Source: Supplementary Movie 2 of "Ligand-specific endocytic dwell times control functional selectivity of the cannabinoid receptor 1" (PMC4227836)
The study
The authors use live-cell TIRF microscopy, which lights only a thin layer at the bottom surface of the cell, and biochemistry to study how the cannabinoid receptor 1 (CB1R) behaves at the cell surface and signals when exposed to different agonists.

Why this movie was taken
It is an example recording of receptor and β-arrestin imaged together in one HEK293 cell treated with the synthetic agonist WIN 55,212-2 (5 µM). Green should be SEP-CB1R, the receptor carrying a pH-sensitive fluorescent tag on its extracellular end (bright at the cell surface, dim in acid). Red should be RFP-tagged β-arrestin. The caption says β-arrestin-2, but the main text cites this movie for β-arrestin-1, so the isoform is unsure. Single panel, two colours overlaid. The caption gives 0.3 Hz (about one image every 3 s) and 30 min in total; the printed clock, read as min:s, runs from 00:00 to 29:54. Methods describe 1–3 min of baseline before agonist, but the exact time of addition here is not stated. No scale bar.

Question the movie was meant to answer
How do the amount and distribution of receptor and β-arrestin at the cell surface behave over time with this agonist, and how do the two signals relate?

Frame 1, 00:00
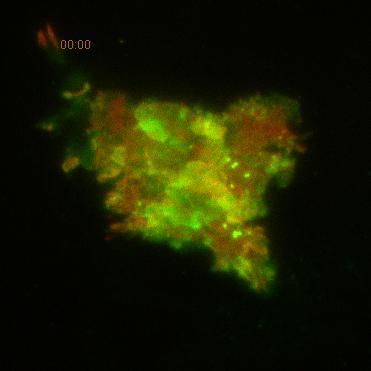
This HEK293 cell carries CB1R, a Gi/o-coupled receptor, in its plasma membrane and β-arrestin in its cytosol. In the usual scheme, an agonist such as WIN 55,212-2 activates the receptor, GRK kinases phosphorylate its tail, and β-arrestin is recruited from the cytosol. Arrestin blocks G-protein coupling, can signal itself, and can link receptors to clathrin and AP2 for endocytosis. The SEP tag reports mainly receptor exposed to neutral medium and dims once a vesicle acidifies; TIRF detects arrestin only near the basal membrane. The movie therefore tests whether arrestin arrives, whether it gathers where receptor clusters, and how long each remains.

The cell now looks largely unstimulated, probably in baseline, though the time of agonist addition is not given. CB1R is spread across the attached underside in broad patches, which may partly reflect how closely the membrane sits to the glass. A few compact receptor spots stand out on one side; they could be pre-existing coated pits, small membrane folds or receptor-carrying vesicles near the surface. Arrestin is diffuse, without a clear array of puncta, and these receptor spots show no obvious matching arrestin enrichment. Its elongated patches at the cell's thin outlying extensions probably mark close contact with the glass rather than receptor recruitment.

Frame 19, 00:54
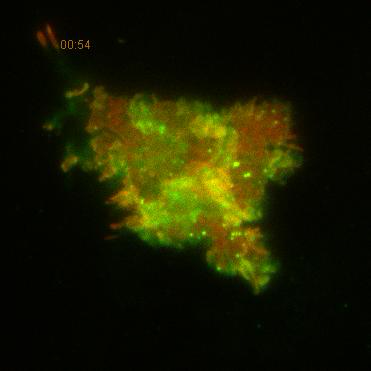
The receptor is being rearranged locally along the basal membrane, while β-arrestin still shows no clear recruitment. The broad CB1R patch near the upper edge dims and breaks up over tens of seconds, while central patches change outline and the cell's margin shifts. Because both signals change together in several places, shifting membrane-glass contact probably explains much of this, rather than receptor loss.

The two brightest CB1R spots on the cell's right side stay nearly in place for the whole interval. This argues against freely moving vesicles and suits anchored structures, such as long-lived coated pits or membrane folds. A few more small spots become visible near the lower edge and in the upper right corner. They could be newly clustered receptor, or clusters exposed as the surrounding signal dims. Arrestin stays diffuse, with no matching array of puncta, which fits baseline or a response too early to see.

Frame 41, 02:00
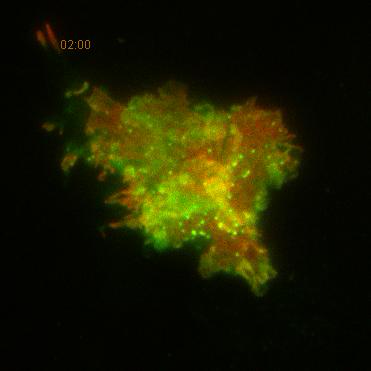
CB1R is now gathering into discrete clusters on the basal membrane, the first change here that looks more like receptor regulation than shifting contact. Puncta near the lower edge multiply gradually from about 01:15, and by 02:00 there are a dozen or more, with others scattered on the right side. Their gradual build-up while neighbouring membrane stays fairly even suits receptors being captured in clathrin-coated pits, probably an early agonist response. Without the addition time or a clathrin marker, constitutive clustering or near-surface vesicles remain possible.

β-arrestin has no clear punctate array of its own. Some lower-right receptor spots look mixed with arrestin signal, but they lie on arrestin-rich background, so recruitment there is only tentative. Receptor clustering is therefore easier to detect than arrestin arrival.

The cell also pushes out a thin lobe at its upper edge, carrying both signals. The two long-lived bright spots dim and change shape, so they are less static than I suggested.

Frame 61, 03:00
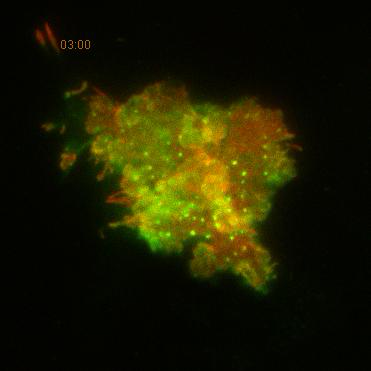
CB1R clustering now extends across more of the basal membrane, with individual clusters turning over. The tight group near the lower edge thins to a few brighter spots, while separate round puncta stand out through the centre and right half, several lasting tens of seconds. The elongated receptor structure on the right gives way to compact spots by about 02:30, perhaps by breaking up or being replaced. In other cells, clathrin-coated pits last about a minute on average [PMC2731173], so this behaviour suits receptor capture in pits. A vanishing spot could mean endocytosis, cluster dispersal or membrane lifting from the glass; the movie cannot yet separate these.

β-arrestin is rising as a diffuse signal: across the basal membrane it is now about 10% brighter than in the first minute, while total receptor signal is unchanged. Arrestin moving from the cytosol towards activated receptor would do this, but so could more cytosol lying close to the glass as the cell spreads. Its signal at most receptor puncta is too faint to prove recruitment there. The steady receptor total gives no sign of bulk surface loss. The cell also keeps remodelling its edge, extending a rounded lobe at the bottom that carries both signals.

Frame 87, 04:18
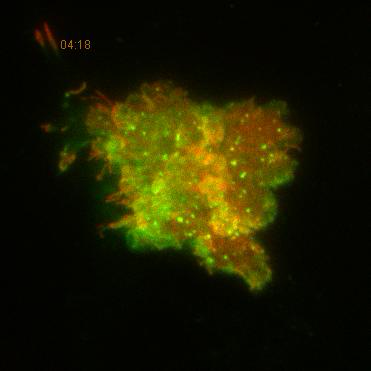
CB1R keeps clustering across the basal membrane, and the population is spreading rather than simply growing. By 04:18 puncta dot the upper right of the cell, where few were distinct at 03:00, while the row near the lower edge thins and is partly replaced. Two right-side clusters hold their positions throughout, at least 78 s, and one becomes brighter and irregular, probably by gaining receptor or a neighbouring cluster. Such anchoring suits receptors held in clathrin-coated pits better than freely moving vesicles. Persistence also means that clustering need not lead promptly to internalization.

β-arrestin still forms no convincing punctate array. A few upper-right spots look mixed, but they lie on arrestin-rich background, so weak recruitment remains possible.

The broad CB1R patch at lower left fades somewhat as the cell spreads a thin receptor-bearing edge there, so membrane redistribution or altered contact could explain it as well as receptor loss. The rounded bottom lobe narrows while the right margin advances, showing continued protrusion and retraction.

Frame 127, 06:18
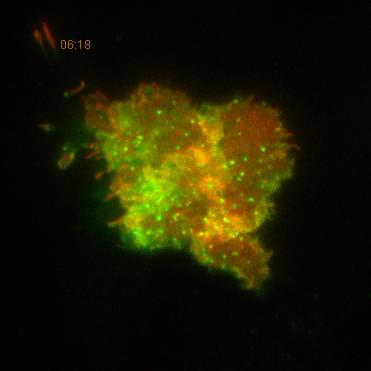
CB1R keeps cycling through clusters, and an anchored site can lose receptor without emptying. One of the two right-side clusters gains receptor until 05:39, then dims by about a third by 06:00 while a compact cluster stays at the same place; the other fades and shifts earlier, from about 05:00. Partial loss followed by continued occupancy suits one pit leaving a shared site, or receptor exchanging through a longer-lived coat, better than a single pit that ends by internalizing. SEP needs acidification to dim, so dispersal or movement out of the TIRF layer also remain possible.

Diffuse β-arrestin continues to rise, now roughly 15% above its first-minute level, with total receptor still steady. Arrestin specks also appear in the lower centre, where CB1R spots form a short arc by 04:57, and are visible again at 05:39 before the group fades. This could be local recruitment, but the specks lie next to receptor rather than squarely on it, so association is uncertain. Most receptor clusters still carry little arrestin of their own.

Diffuse CB1R thins in the upper centre but brightens at lower left, so the earlier fading there was not lasting receptor loss. Parts of the right margin retract into spikes.

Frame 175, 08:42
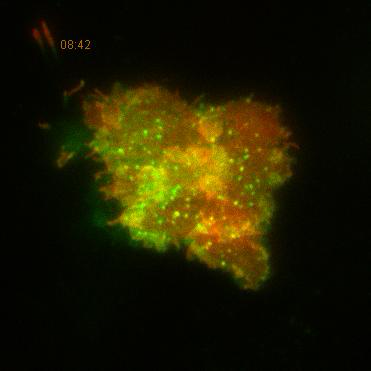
CB1R clustering now looks like a sustained, cell-wide turnover: puncta persist across the left, centre and right of the basal membrane, but their membership changes. In the lower centre, receptor spots gather into a short, bright row by 07:06 and stay in nearly the same place until about 08:18; by 08:42 one compact spot dominates. This suits repeated capture at a favoured patch of membrane, perhaps a clathrin-coated hotspot, although a few long-lived pits would look similar.

Total receptor signal, steady for the first six to seven minutes, now begins to fall, by about 5% by 08:42. Diffuse CB1R fades along the lower-left edge and partly in the patch above it, while discrete spots emerge beside that patch. Receptor moving from free membrane into clusters, with some internalized, could produce this. A loss that starts only after minutes of steady imaging is hard to explain by SEP bleaching alone, though contact with the glass has repeatedly altered this area.

Diffuse β-arrestin levels off about 17% above its first-minute level, so the two signals have parted: arrestin near the membrane has risen while receptor starts to decline. The surviving lower-centre spot has a mixed signal and may hold some arrestin, yet most receptor puncta show little arrestin enrichment.

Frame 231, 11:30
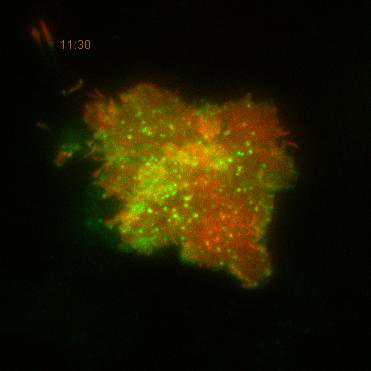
CB1R is becoming more concentrated in clusters while its diffuse signal thins, as expected if receptor capture and removal are outpacing resupply. This is the steepest decline so far: total receptor signal drops by about a tenth in under three minutes, while β-arrestin stays level. The compact lower-centre spot persists until about 10:06. By 10:33–11:03 several bright puncta occupy that area, and others gather beside the central patch, supporting repeated capture at favoured membrane sites.

The lower-right region shifts toward arrestin-dominated signal as its diffuse receptor fades. Unequal change in the two signals is harder to explain by contact with the glass alone, so local receptor depletion is plausible, though bleaching of SEP could contribute. In contrast, the lower half of the central patch dims mostly between 10:06 and 10:33, abruptly enough that membrane lifting probably contributes.

β-arrestin becomes visible at particular receptor clusters. A site at the upper end of the lower-centre group, faint earlier, is steadily occupied by both signals from about 10:00, and its arrestin strengthens alongside its receptor, as co-recruitment should look. Faint arrestin specks also appear in the lower-right region, but most bright CB1R clusters still lack clear enrichment.

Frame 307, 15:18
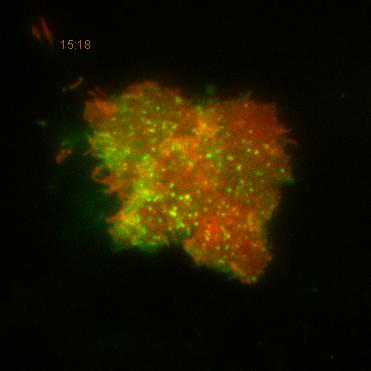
CB1R continues to shift from diffuse membrane into clusters, with local depletion clearer now. The broad central receptor patch shrinks gradually to a curved band by 13:24–14:03, and its upper arm then fades. Arrestin signal remains where receptor was lost, so the membrane probably stays near the glass. This favours receptor capture and removal outpacing resupply, although SEP bleaching could contribute and lateral redistribution is possible.

Clusters keep turning over. The bright row on the right gives way to scattered, mostly dimmer puncta, while the lower-centre group persists, with the site at its upper end occupied continuously since about 10:00. That supports a favoured capture site or long-lived pits rather than uniformly rapid internalization.

β-arrestin now forms distinct puncta that coincide with receptor. At the upper-end site its local contrast grows from about half that of receptor to near equality by 15:18, partly because arrestin there strengthens and partly because receptor weakens. Across the cell, clusters with clear arrestin increase from about a third to over two-fifths of receptor puncta. Recruitment therefore looks gradual and cluster-specific, since many receptor-dominated spots remain. The diffuse arrestin level changes little in this interval.

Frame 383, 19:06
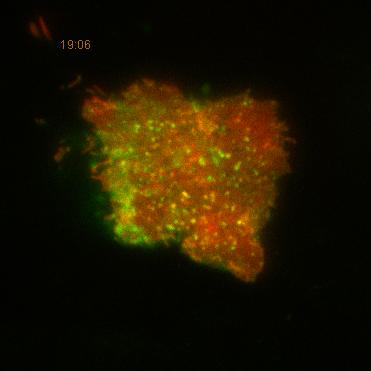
CB1R keeps leaving the diffuse membrane pool while cluster turnover continues. The curved receptor-rich band at lower left narrows to a strip along the cell edge by 19:06, and arrestin signal remains over the membrane it vacates. This again favours receptor removal or redistribution over lifting from the glass, with SEP bleaching still possible.

The lower-centre arrestin-bearing site stays occupied at the same place, now for about nine minutes, while neighbouring puncta thin out. In other cells single coated pits average about one minute and flat clathrin plaques four to five [PMC2731173], so a plaque or a hotspot reused by successive pits is more likely. Near the cell centre, compact bright receptor spots give way by 18:27 to larger, irregular patches that are dimmer by 19:06, perhaps merging clusters or near-surface vesicles. In the study's acid-quench recording of another cell, nearly all SEP-CB1R signal disappears, so most of what is seen here is probably surface receptor.

At the long-lived site β-arrestin contrast now equals that of receptor, a clear case of sustained co-recruitment. The bright central receptor spots carry almost none, with arrestin specks only beside them from 16:33 to 18:27. Receptor clusters therefore differ strongly in arrestin content, which may reflect their age or the kind of coat beneath them.

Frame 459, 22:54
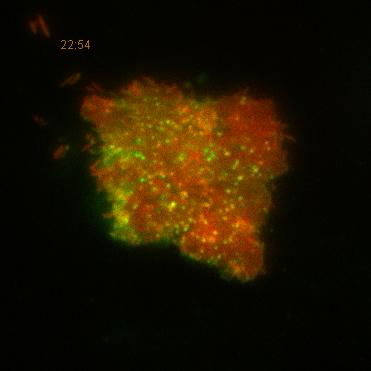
CB1R turnover continues in a slower, steadier phase, with discrete clusters persisting as the remaining diffuse receptor thins more slowly. The lower-left corner loses about a fifth of its receptor signal between 20:21 and 21:00, leaving a narrow strip along the edge. Arrestin signal persists over the membrane just inside that strip, but the corner's own outline shifts slightly, so altered contact may contribute there.

The long-lived lower-centre site remains occupied in place, now for about thirteen minutes, with its receptor weakening somewhat while its β-arrestin holds. Just beside it, a changing cluster condenses into one dominant spot by 22:15. Together they strengthen the case for a stable hotspot or clathrin plaque that keeps receiving receptor. To the right of centre, a compact receptor spot lasts from about 21:00 to 22:15, then a small ring of spots occupies its place, perhaps splitting or replacement by new pits.

β-arrestin puncta are now numerous, and more than half of receptor clusters carry clear arrestin. At a long-occupied cluster on the right, arrestin contrast has grown since about 18:00 while receptor has changed little, so fading receptor over an arrestin background cannot explain the mixed signal there. The receptor-dominated spot and ring show that clustering need not carry detectable arrestin.

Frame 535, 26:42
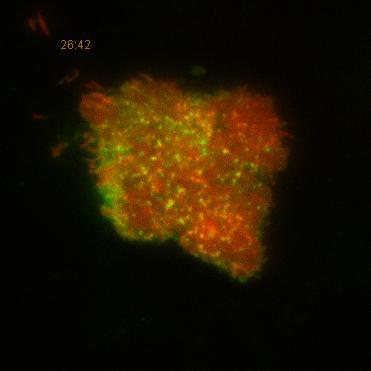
CB1R cycling has reached something near a steady state: clusters keep forming and dispersing, but little further diffuse receptor is lost in this interval. The dominant lower-centre cluster stays in place throughout, brightest and broadest at 23:33, weaker at 24:09, then distinct again to 26:42. This fluctuation without displacement suits a plaque or hotspot that exchanges receptor. Right of centre, the ring disperses by 23:33, yet an irregular receptor patch occupies nearly the same site by 24:09 and recurs in changing forms, again suggesting local reuse.

From 24:48 onward, more central puncta carry mixed signal and fewer are receptor-dominated; about two-thirds of receptor clusters now hold clear β-arrestin. At the long-lived lower-centre site arrestin reaches its strongest around 25:00 with receptor roughly equal, and at the long-occupied right-side cluster arrestin again gains while receptor holds. Late co-recruitment is therefore real at these clusters, although SEP dimming could add to the mixed look of others. Arrestin is accumulating at established sites rather than arriving in a sudden cell-wide surge.

A sharp border separates the receptor-bearing upper centre from the arrestin-dominated upper right. Freely diffusing receptor should blur such a border, so a membrane fold, a diffusion barrier or perhaps a neighbouring cell may lie there; receptor depletion alone explains it poorly.

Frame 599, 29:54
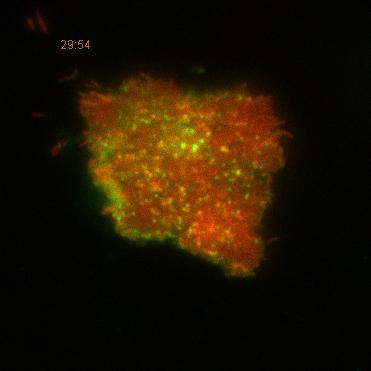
CB1R is still being gathered into clusters as the recording ends, so surface receptor remains available after nearly 30 min. Just left of the upper-right border, scattered spots give way to a compact group by 28:18. From 28:51, two spots stay in nearly the same place and brighten to 29:54. This steady gain suits capture of receptor from nearby membrane, perhaps resupplied by recycling; a single vesicle fusion would usually flash and spread within seconds. Meanwhile, the dominant lower-centre cluster loses roughly a third of its receptor, showing that even favoured sites wane. Its arrestin-rich neighbour stays occupied to the end, about 20 min in all, with both signals somewhat weaker.

The lower-left receptor strip narrows as the edge draws inward slightly, so retraction may contribute to that loss.

β-arrestin is scarcely enriched at the brightest new clusters, although about two-thirds of receptor clusters elsewhere carry it. The contrast between new and long-lived clusters suggests that arrestin builds up with cluster age, or that these clusters differ in kind. Diffuse arrestin edges up slightly, without an abrupt surge.

The upper-right border persists, with receptor signal still nearly twice as high on its inner side, so whatever limits mixing there lasts for minutes.

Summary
CB1R, when activated by an agonist, can be phosphorylated, bind β-arrestin and be captured in coated pits for endocytosis. At 00:00 receptor covers the basal membrane in broad patches and β-arrestin is mostly diffuse. Receptor puncta multiply from about 01:15 and are numerous by 03:00, probably an early agonist response, though the addition time is unknown. Diffuse arrestin rises at the same time, by about 17% by 09:00, while total receptor stays level for six to seven minutes. Receptor then falls by about 30%, fastest from 08:00 to 13:00 and near a plateau by 22:00, most clearly as the broad central patch shrinks towards the left edge. Arrestin signal stays where receptor fades, and the loss starts late, so receptor removal or redistribution is more likely than lifting from the glass or simple SEP bleaching alone. Clusters turn over throughout, some in tens of seconds, while a few sites stay occupied for many minutes. From about 10:00 arrestin becomes visible at receptor clusters and slowly comes to mark most of them. New clusters still brighten just before 29:54, so capture continues, perhaps fed by recycling.

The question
This movie answers largely, for one cell. Receptor and arrestin move in opposite directions: receptor signal at the basal surface ends about 30% lower, arrestin nearly 30% higher, with most of arrestin's rise in the first nine minutes. Both also become punctate, but not together. Receptor clusters within minutes; clear arrestin is found at roughly a third of receptor puncta around 06:00–10:00, nearly half by 15:00 and about two-thirds after 24:00. At one right-side cluster arrestin grows from 18:00 to 27:00 while receptor holds, so receptor fading cannot produce the mixed signal there. Receptor-dominated clusters, including the newest at 29:54, show that clustering need not carry visible arrestin. The pattern is gradual, sustained co-recruitment rather than a brief surge. In other work WIN 55,212-2 also brings β-arrestin-2 to the membrane of CB1R cells [PMC6468047]. Without a vehicle control, clathrin marker or stated addition time, recruitment onset and the share of true endocytosis stay unknown, and part of the diffuse arrestin rise could be cytosol moving closer to the glass.

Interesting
First, some cluster sites far outlast a coated pit. One lower-centre site holds receptor and arrestin from about 10:00 to the end, roughly 20 min, and a right-side site is used from at least 03:00 to the end. Pits average about a minute and plaques four to five [PMC2731173], so a plaque or a reused hotspot is likely. I am confident of the occupancy, less of its identity. Clathrin imaging with photobleaching of single spots would test for exchange.

Second, arrestin content differs between clusters: old sites have arrestin contrast equal to receptor, while bright new or short-lived ones have almost none. Arrestin may build up with age, or mark clusters slow to internalize. Confidence in the difference is high, in its cause low. Tracking both signals from each cluster's birth, with a phosphorylation-deficient CB1R as control, would help.

Third, elongated arrestin-rich streaks at outlying tips carry little receptor. The most isolated pair loses more than half its signal while arrestin under the cell rises, so that rise is not a general brightening of the image. The streaks may be adhesions that bind arrestin, or cytosol held close to the glass. Confidence in a specific association is low. Paxillin co-imaging with free RFP as a control would distinguish them.

